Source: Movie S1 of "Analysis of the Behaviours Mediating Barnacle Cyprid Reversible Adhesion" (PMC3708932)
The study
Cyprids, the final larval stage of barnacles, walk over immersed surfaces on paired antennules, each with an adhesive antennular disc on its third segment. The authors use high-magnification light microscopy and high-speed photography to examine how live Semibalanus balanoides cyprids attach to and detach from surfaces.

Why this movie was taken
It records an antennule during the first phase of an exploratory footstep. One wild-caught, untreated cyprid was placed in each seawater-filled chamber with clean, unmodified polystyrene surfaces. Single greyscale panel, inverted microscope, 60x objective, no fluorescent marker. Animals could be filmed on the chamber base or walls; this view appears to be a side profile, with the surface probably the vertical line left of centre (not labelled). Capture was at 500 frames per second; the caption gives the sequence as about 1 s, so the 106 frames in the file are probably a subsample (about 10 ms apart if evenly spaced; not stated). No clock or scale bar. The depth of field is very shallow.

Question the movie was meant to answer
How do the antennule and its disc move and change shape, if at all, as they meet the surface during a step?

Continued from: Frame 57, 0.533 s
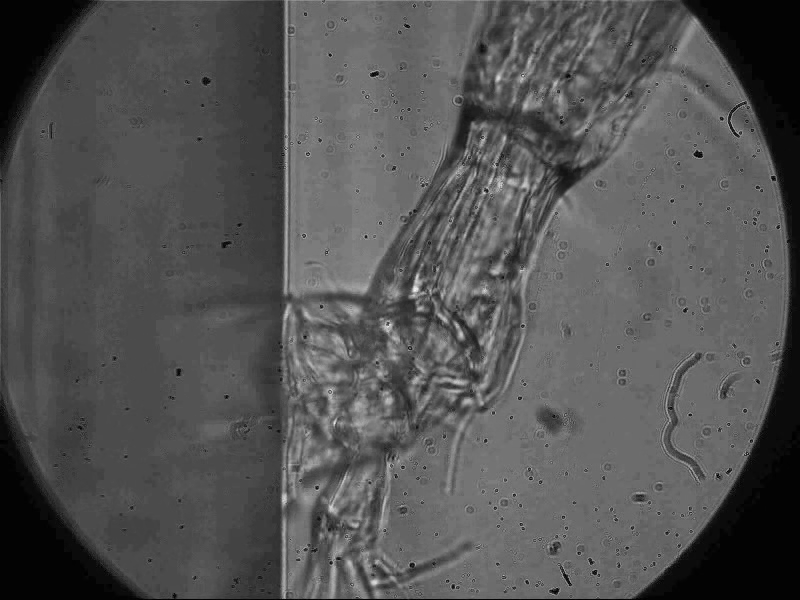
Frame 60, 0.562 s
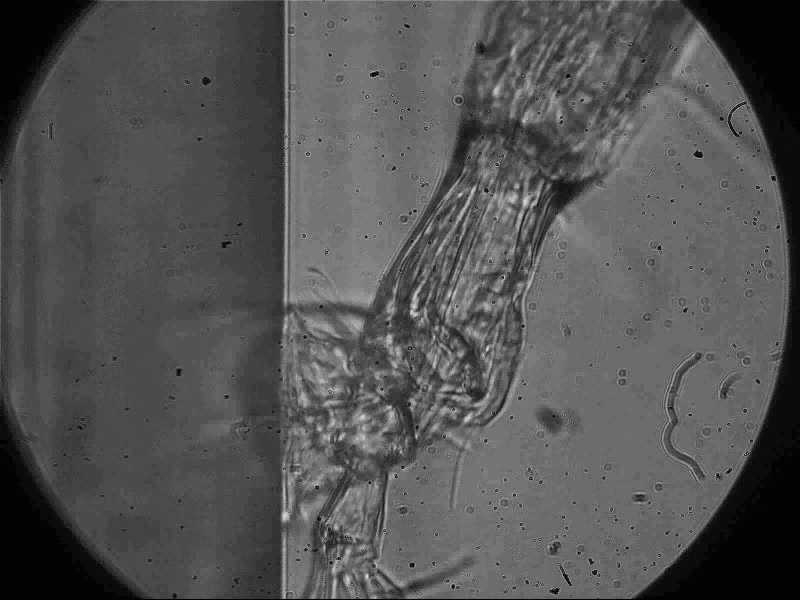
The cyprid's foot gives way: the disc's trailing edge, which had lagged, now slides forward along the polystyrene with the limb. In the first 10 ms, the trailing corner still nearly holds while the second segment's proximal joint edges forward. Over the next 20 ms, the corner speeds up until it moves almost as fast as the joints above it. The resistance was therefore temporary, as if the push from up the limb or body had exceeded what adhesive or friction could bear.

The slide is not quite uniform. The corner still covers only half to two-thirds of the distance covered by the limb, while the disc's free end and the fourth segment stay close to it. The face therefore lengthens a little more along the surface, and the trailing edge leans slightly further forward. That keeps the hint of stretching or shear alive, although the free end may still be rolling down onto the surface, which would look the same. The proximal joint blurs as the seta behind the disc sharpens, so the view is still shifting through focus, and full contact at the free end remains unresolved.

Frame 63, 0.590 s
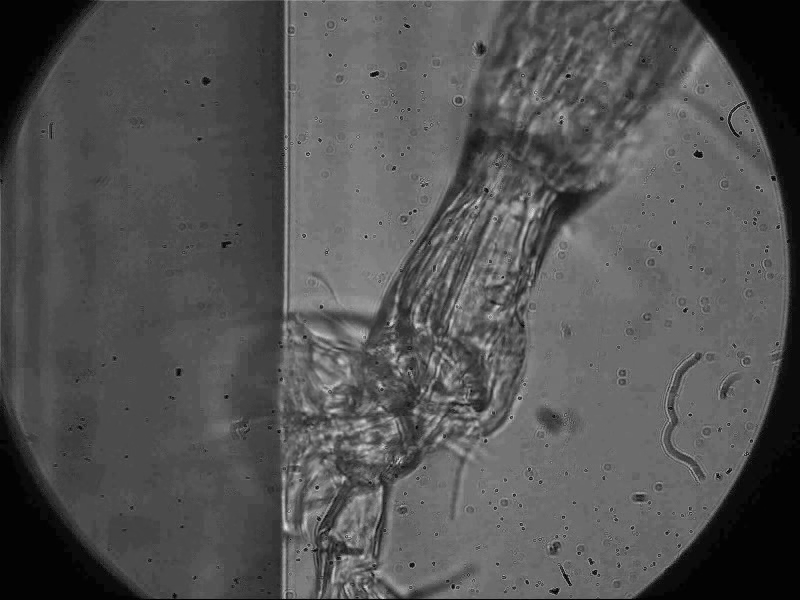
The cyprid's sliding foot stops abruptly. For about 20 ms the disc's trailing corner, the face, the second-third joint, the base of the fourth segment and the second segment's proximal joint all advance together, at roughly 2-3% of the disc's length every 10 ms. Then, at about 0.58 s, the foot halts within a single 10 ms step, and points along the face rebound very slightly. The proximal joint creeps on a little and drifts outward from the wall.

Two causes fit. The contact may have caught, arresting the limb through the foot, or the drive from further up the limb or body may have paused. Because the second segment stops almost as suddenly as the disc, the movie cannot separate them, and the tiny rebound suits springy cuticle in either case. The sequence of lag, slip and arrest looks like stick-slip, but one cycle is not enough to call it that.

The third segment's trailing edge keeps its angle, so no large recoil follows. Inside this segment, a curved fold near the fourth segment fades while transverse lines become clearer. Soft cuticle may be refolding, but a slight roll or focus change is at least as likely. The disc face remains along the surface, though complete contact at its free end cannot be resolved.

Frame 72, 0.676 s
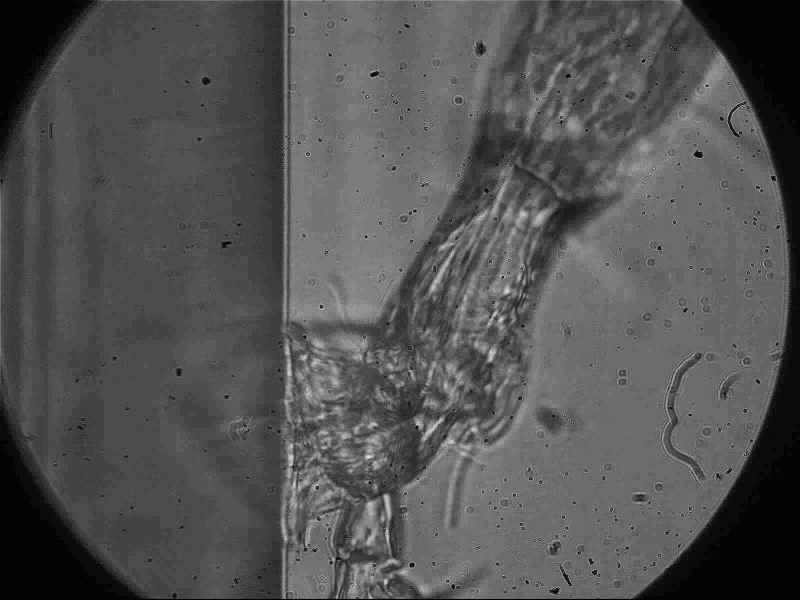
The cyprid's foot stays still for about 30 ms more, then creeps forward again along the polystyrene, while the limb seems to roll about its long axis or shift in depth. The creep is shared: the disc's trailing corner, points along its face, the fourth segment's base and the second segment's proximal joint all move similar distances, and the face moves at least as far as the limb. The placed foot is therefore being carried or dragged, with no sign of shear building above it, and it does not release.

During the creep the fourth segment's base swings outward, away from the wall, while features inside the third segment move the other way. The fold pattern at the second-third joint fades, and a sharp transverse line appears at the second segment's proximal joint. Such opposed movements fit a small roll better than focus alone, although the surface line itself is also changing focus. The third segment bulges more roundly around the fourth's base, which could be soft cuticle redistributing or simply another part of it turned into view.

By the end, a continuous bright margin runs along the disc face at the polystyrene. The disc rim or velum may lie flatter, but spreading is unproven. Keeping the foot moving may keep its bond easy to break, though that is a guess.

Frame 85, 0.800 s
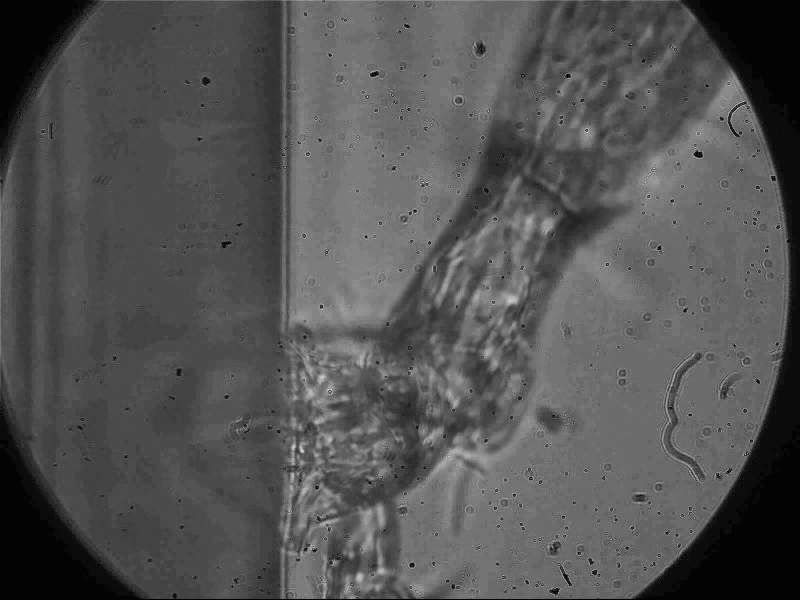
The cyprid's foot comes to rest on the polystyrene while the limb above keeps moving. The disc's trailing corner and face finish their creep by about 0.73 s and then stay put, with no lift. The second segment's proximal joint drifts slowly outward from the wall throughout, and after about 60 ms it also resumes moving forward. From then on the limb travels over a stationary foot, as the body or proximal limb probably continues its advance. The steady drift differs from the abrupt outward jerk at 0.352 s. The contact resists both the outward and the forward load, but adhesive, friction and simple resting contact under light load remain possible.

The fourth segment's base, which had swung outward, now swings back toward the wall, so the distal limb is probably rolling back slightly. The second segment's striations and the rounded fold in the third segment fade. The surface line loses its sharpness over the same interval, so a shift of the focal plane explains much of that. The bright margin I noted at 0.676 s is now patchy, so it was probably a focus effect, weakening that hint of flattening. Fine oblique lines sharpen near the disc's free end, perhaps setae or velum edge, but no clear spreading accompanies them.

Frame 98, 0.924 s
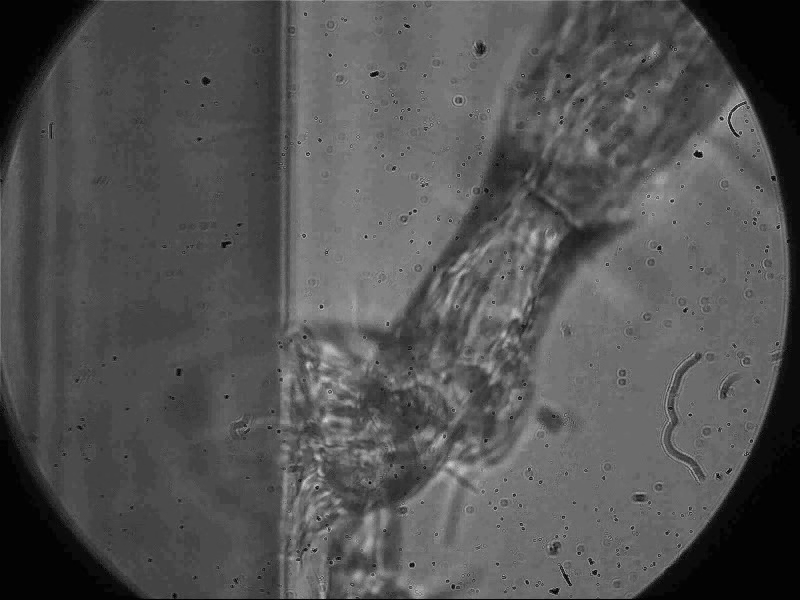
The cyprid keeps its disc placed while the limb moves forward over it in small, steady steps, shearing the third segment. The second segment's proximal joint and its distal end advance by similar amounts, about 6-7% of the disc's length. The middle of the third segment moves one-third to two-thirds as far. The disc's trailing corner, the face beside the surface and the fourth segment's base show little or no measurable movement. Such a graded offset is what a soft segment held at its face should show, although some flexion at the second-third joint probably contributes.

The outward drift I described at 0.800 s has nearly ended: the joint now travels almost parallel to the polystyrene, so the body or proximal limb is probably loading the foot mainly in shear. The contact resists this load without releasing, but adhesive and friction remain indistinguishable.

Only the disc's free end may creep forward slightly, by a quarter to a third of the limb's advance, which would lengthen the face a little. Folds near the second-third joint and fine curved lines by the free end sharpen. The lines could be setae or velum margin, and focus can explain their appearance, so this is weak evidence that the disc spreads.

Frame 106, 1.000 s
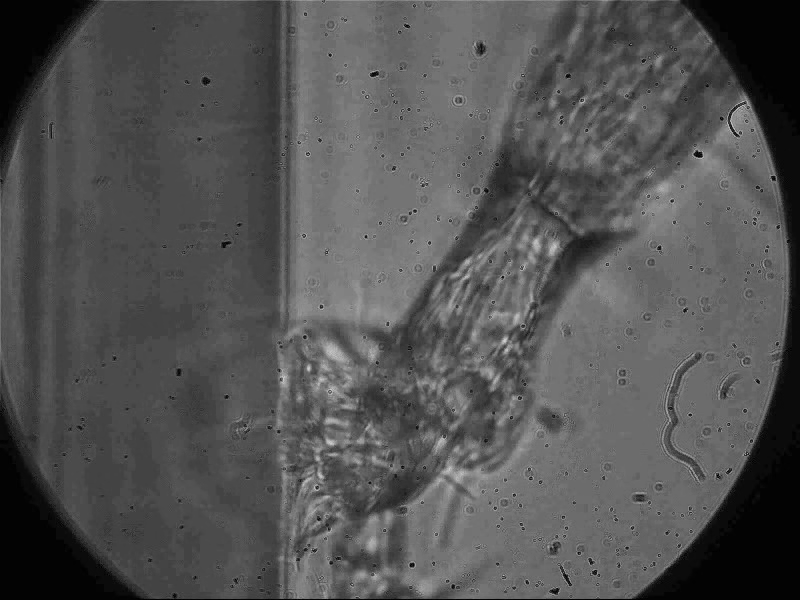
The cyprid ends the sequence with its foot still placed, while the limb above presses forward slightly and ever more slowly. Most of the advance falls in the first 20 ms. The second segment's proximal joint and distal end move nearly the same small distance along the polystyrene, so the segment is carried as a unit. The middle of the third segment moves about half as far, and the disc's trailing corner, its face and the fourth segment's base hardly at all. The shear across the soft third segment therefore grows a little more without breaking the contact, and nothing suggests that it relaxes.

The disc shows no lift, peeling or clear spreading. Striations on both sides of the proximal joint sharpen; they could be muscle fibres or cuticle. Oblique folds appear beneath the third segment's trailing edge, and fine curved lines at the free end become more distinct. Soft cuticle may be buckling under the load, but focus explains both equally well.

The movie thus shows edge-first placement, sliding, settling and finally a foot that stays put while the limb advances. It makes shear compliance of the third segment likely, without proving that the disc face itself deforms or which force holds it.

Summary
A cyprid explores with paired antennules that must grip, sense and release. Here one foot steps and stays down. The antennule reaches along the polystyrene (to about 0.1 s), then steers toward it, with limb or body drive and probably flexion at the second-third joint. Setae at the disc's edge reach the surface line at about 0.16-0.17 s, and the disc's trailing corner follows at about 0.19 s. The third segment then rolls down while sliding forward, which narrows a wedge of water. The fourth segment's curved setae arrive at about 0.23-0.24 s. A brief outward jerk at about 0.35 s does not release the foot, and rolling resumes. By about 0.5 s most of the disc face lies along the surface. The limb then pushes the foot into a forward slide that stops abruptly at about 0.58 s. After a short creep the disc comes to rest at about 0.73 s and stays put to 1.0 s, while the limb advances over it. Temporary adhesive probably helps, but adhesion, friction and resting contact look alike here. No detachment was filmed.

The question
The movie answers this partly. The movement is clear: the disc arrives oblique, lands edge first, slides and rolls toward flat (0.171-0.333 s), then largely settles by 0.495 s. Shape change is of two kinds. In the third segment it is likely: from about 0.73 s the second segment advances by about an eighth of the disc's length, the middle of the third segment by roughly half of that, and the disc face hardly at all. This is graded shear, although joint flexion may share in it; another movie from the same study is captioned as showing the third segment yielding in shear. In the disc face it is less certain. Before contact the face is smoothly convex (0.124-0.143 s); later much of it follows the straight surface, so it probably conforms. Between 0.5 and 0.58 s its free end advances farther than its trailing corner, as if it lengthened by about a tenth. However, the free end rolling down, limb roll and a focal plane that shifts during the movie could mimic flattening or lengthening. Complete contact at the free end remains unproven.

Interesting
First, setae reach the surface about 20 ms before the disc. They may trigger or guide placement. The order is fairly secure, a sensory role only a guess. Ablating setae, or recording from their neurons during steps, would test it.

Second, the placed foot lags, slides, halts within about 10 ms (0.58 s), creeps (0.63-0.73 s) and then holds while the limb shears the third segment (0.73-1.0 s). The contact may yield to shear early and resist it later, as if grip builds with time. I am fairly sure of the movements, unsure of the cause, because a paused drive could also stop the foot. Tracking the foot while measuring force on surfaces of different chemistry, with interference imaging of contact area, could separate adhesive from friction and from changes in drive.

Third, the limb jerks outward at about 0.35 s, then presses down again. It could test grip before loading, but may be a wobble or a roll in depth; my confidence is low. Two-view filming of many steps would show whether it recurs and whether its outcome predicts pressing on or lifting off.

